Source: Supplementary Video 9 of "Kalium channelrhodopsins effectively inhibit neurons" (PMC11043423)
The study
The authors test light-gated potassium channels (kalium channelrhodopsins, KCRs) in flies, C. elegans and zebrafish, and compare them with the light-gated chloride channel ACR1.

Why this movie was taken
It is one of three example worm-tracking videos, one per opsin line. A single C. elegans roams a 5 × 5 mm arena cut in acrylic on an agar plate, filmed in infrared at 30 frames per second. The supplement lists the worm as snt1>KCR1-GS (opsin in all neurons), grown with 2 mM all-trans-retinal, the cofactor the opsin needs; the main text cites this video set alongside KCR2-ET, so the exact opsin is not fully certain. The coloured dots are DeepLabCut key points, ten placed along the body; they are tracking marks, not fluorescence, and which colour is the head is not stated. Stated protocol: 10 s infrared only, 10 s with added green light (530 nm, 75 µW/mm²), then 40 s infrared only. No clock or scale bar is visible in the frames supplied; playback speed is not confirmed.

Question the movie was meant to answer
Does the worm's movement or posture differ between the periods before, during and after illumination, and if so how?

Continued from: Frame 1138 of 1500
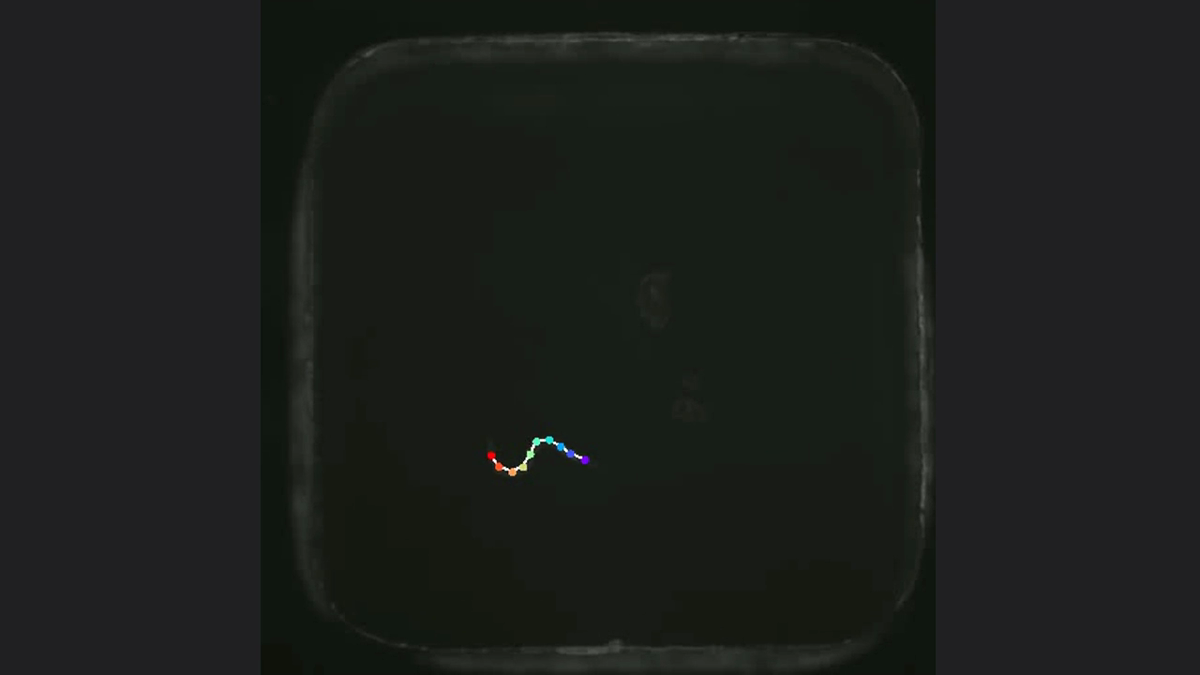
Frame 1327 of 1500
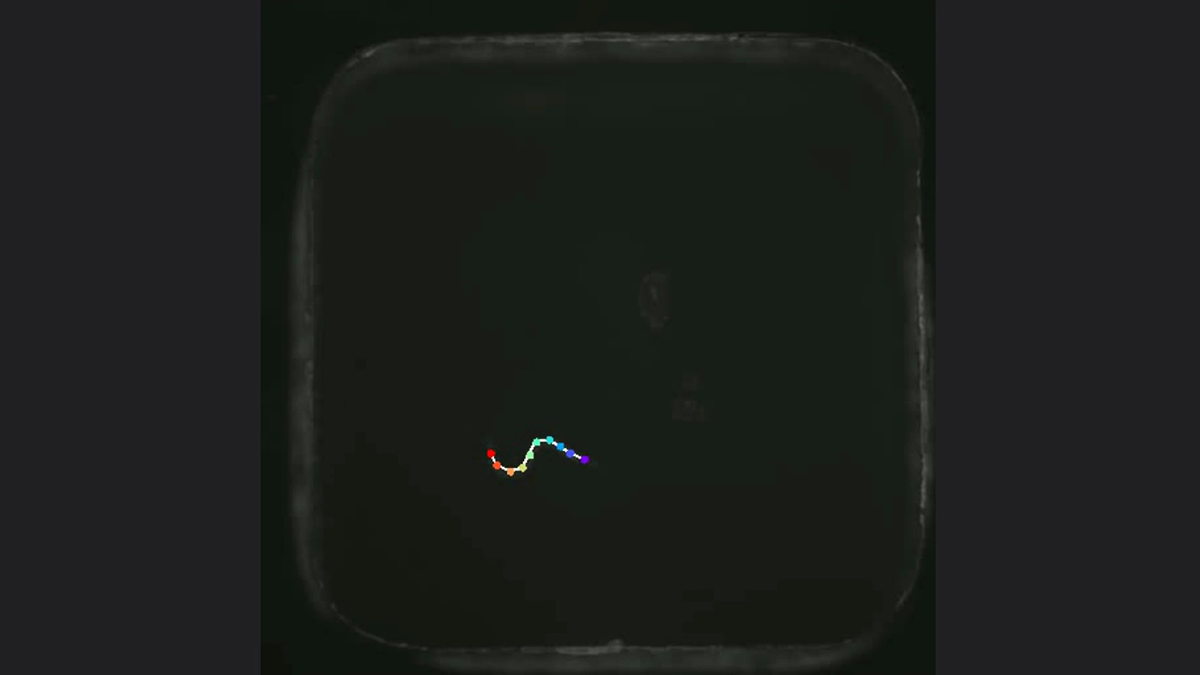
The worm stays arrested for another 7.6 s, to about 33 s after light-off, so its motor circuit still sends out no bending waves. Both bends hold their places. The points nearest the red end differ by only 0.01 to 0.02 mm, within tracking jitter, so neither crawling nor a head swing has resumed.

Near-stillness in the dark has now lasted about 26 s. A stop this long does not require light to be on at the time, yet every long stop here follows illumination, and the 10 s baseline was too short to show whether this worm makes such stops unprompted. The ACR1 and KCR1-ET companions, lit by the same protocol, are moving by this stage, so the stop is not a general consequence of the light.

A delayed after-effect particular to this opsin or animal therefore remains open, perhaps altered network excitability or arousal after pan-neuronal silencing, alongside spontaneous quiescence. A stimulus, such as gentle touch, could test whether the worm is still able to move; posture alone cannot.

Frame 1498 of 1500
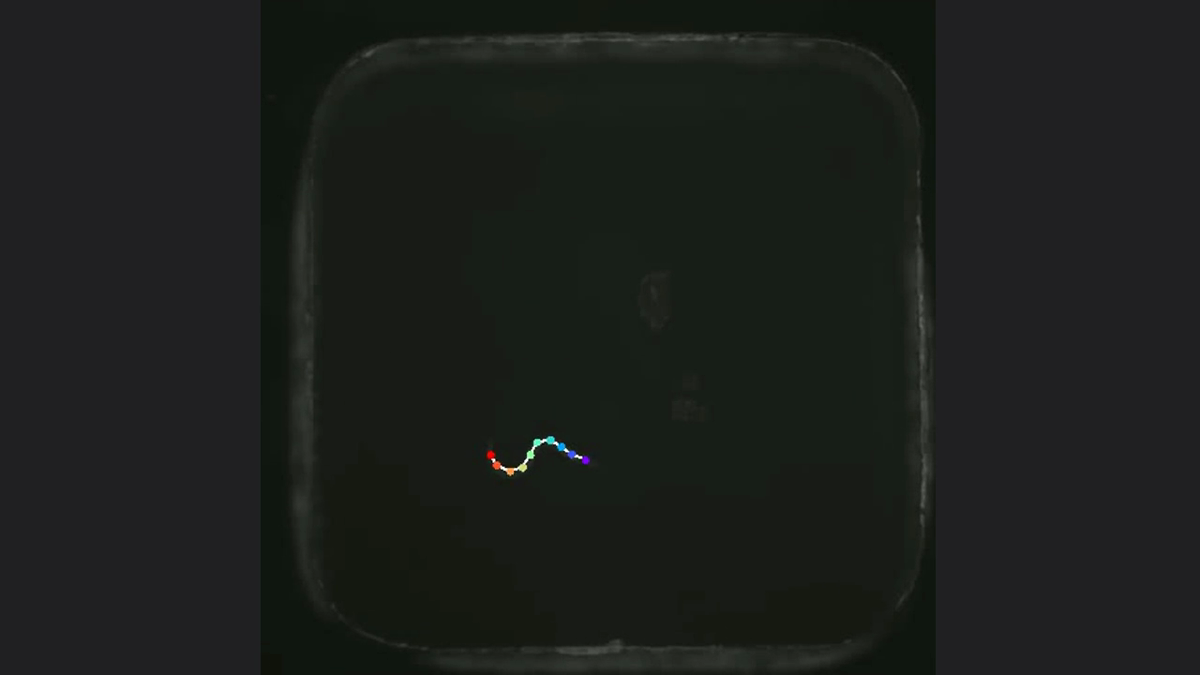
The worm stays arrested for the final 6.8 s, so its motor circuit ends the recording, about 40 s after light-off, in the same low-activity state. Both bends hold their places, and differences of about 0.01 mm along the body are within tracking jitter, so neither crawling nor a resolvable head swing has resumed. Near-stillness in the dark has now lasted about 33 s. The key-point length is some 6% shorter than in the light, which could mean that muscle tone persists, but the key points do not reach the tips and follow a different posture, so this is weak evidence.

Overall, this worm crawled intermittently before light, stopped crawling within half a second of light-on and crept to full rest with its mid-body bends retained, moved again within about a second of darkness, then stopped for most of the remaining time. The arrest after light-on and prompt restart after light-off fit reversible potassium-channel silencing of neurons. The late stop is not explained by simple channel closure kinetics; it is probably either spontaneous quiescence or a delayed after-effect. Distinguishing these, and confirming the light effect itself, would need more worms, no-retinal controls and a longer baseline.

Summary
C. elegans crawls by passing alternating muscle contractions along its body, under motor neurons directed by forward and backward command interneurons. In this worm, green light should open potassium channels in all neurons, hyperpolarizing them and reducing transmitter release. Times assume 1500 frames span 60 s, supported by the "Light On" label, shown for 10 s.

From 0 to 10 s the worm crawled intermittently, mostly red end first, with pauses and short direction changes. The violet end swung alone in the pauses and usually leads in the companion films, so it is probably the head and the red-led runs probably reversals; this is not settled. In green light (10–20 s), crawling halted within about 0.4 s. Both ends then straightened during a fading violet-led creep, and the worm lay still from about 18 s with its mid-body bends retained.

In darkness it stayed still for about 0.7 s, slid briefly violet end first, then crawled red end first for about 1.2 mm, passing complete bends along its body until about 27 s. It then stopped and stayed nearly motionless to 60 s. Brief neuronal silencing with rapid recovery explains the first arrest, but channel closure kinetics alone do not explain the second.

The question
Partly. Movement differed: the worm crawled intermittently before light (frames 1–250), stopped crawling about 0.4 s into it (by frame 259) and crept to rest (to 499), and moved again within about a second of light-off (from about 517), continuing to about frame 680. Posture differed less: bends stopped propagating and the ends straightened, but the mid-body bends remained and key-point length rose only about 2% before returning, within baseline scatter, so the worm neither collapsed straight nor contracted grossly.

The timing supports reversible silencing. However, baseline pauses and the long stop in darkness (about 680–1498) show that arrest alone is not specific to light being on. One worm without a no-retinal control cannot establish cause.

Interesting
1. The worm recovered, then stayed nearly still for about 33 s in darkness, while the ACR1 and KCR1-ET companions were moving by the end of their films. This could be spontaneous quiescence or a delayed after-effect of silencing. In worm muscle, wild-type KCR1 allowed only slow recovery after light (PMC12866730), but here full waves returned first. I am confident of the stop, not its cause. Longer baselines, no-retinal controls, touch tests and RIS calcium imaging could separate these.

2. During light, the worm crept violet end first by about 0.1 mm, fading with a time constant near 3 s, as its ends straightened. Both companion worms crept slightly the same way. This favours passive relaxation, though weak drive from incompletely silenced neurons is possible. I am confident of the creep, less so of its cause. Muscle calcium imaging, varied light intensity and higher-resolution body-length measurement would help.

3. On recovery, a short violet-led slide preceded red-led crawling that peaked near 0.4 mm/s, above the baseline peak just under 0.3 mm/s. If violet is the head, release from silencing was followed by a long, fast reversal, perhaps from post-inhibitory rebound in the backward (AVA-type) circuit. My confidence is low from one trial. Repeated light pulses with head identification and AVA/AVB calcium imaging would test it.

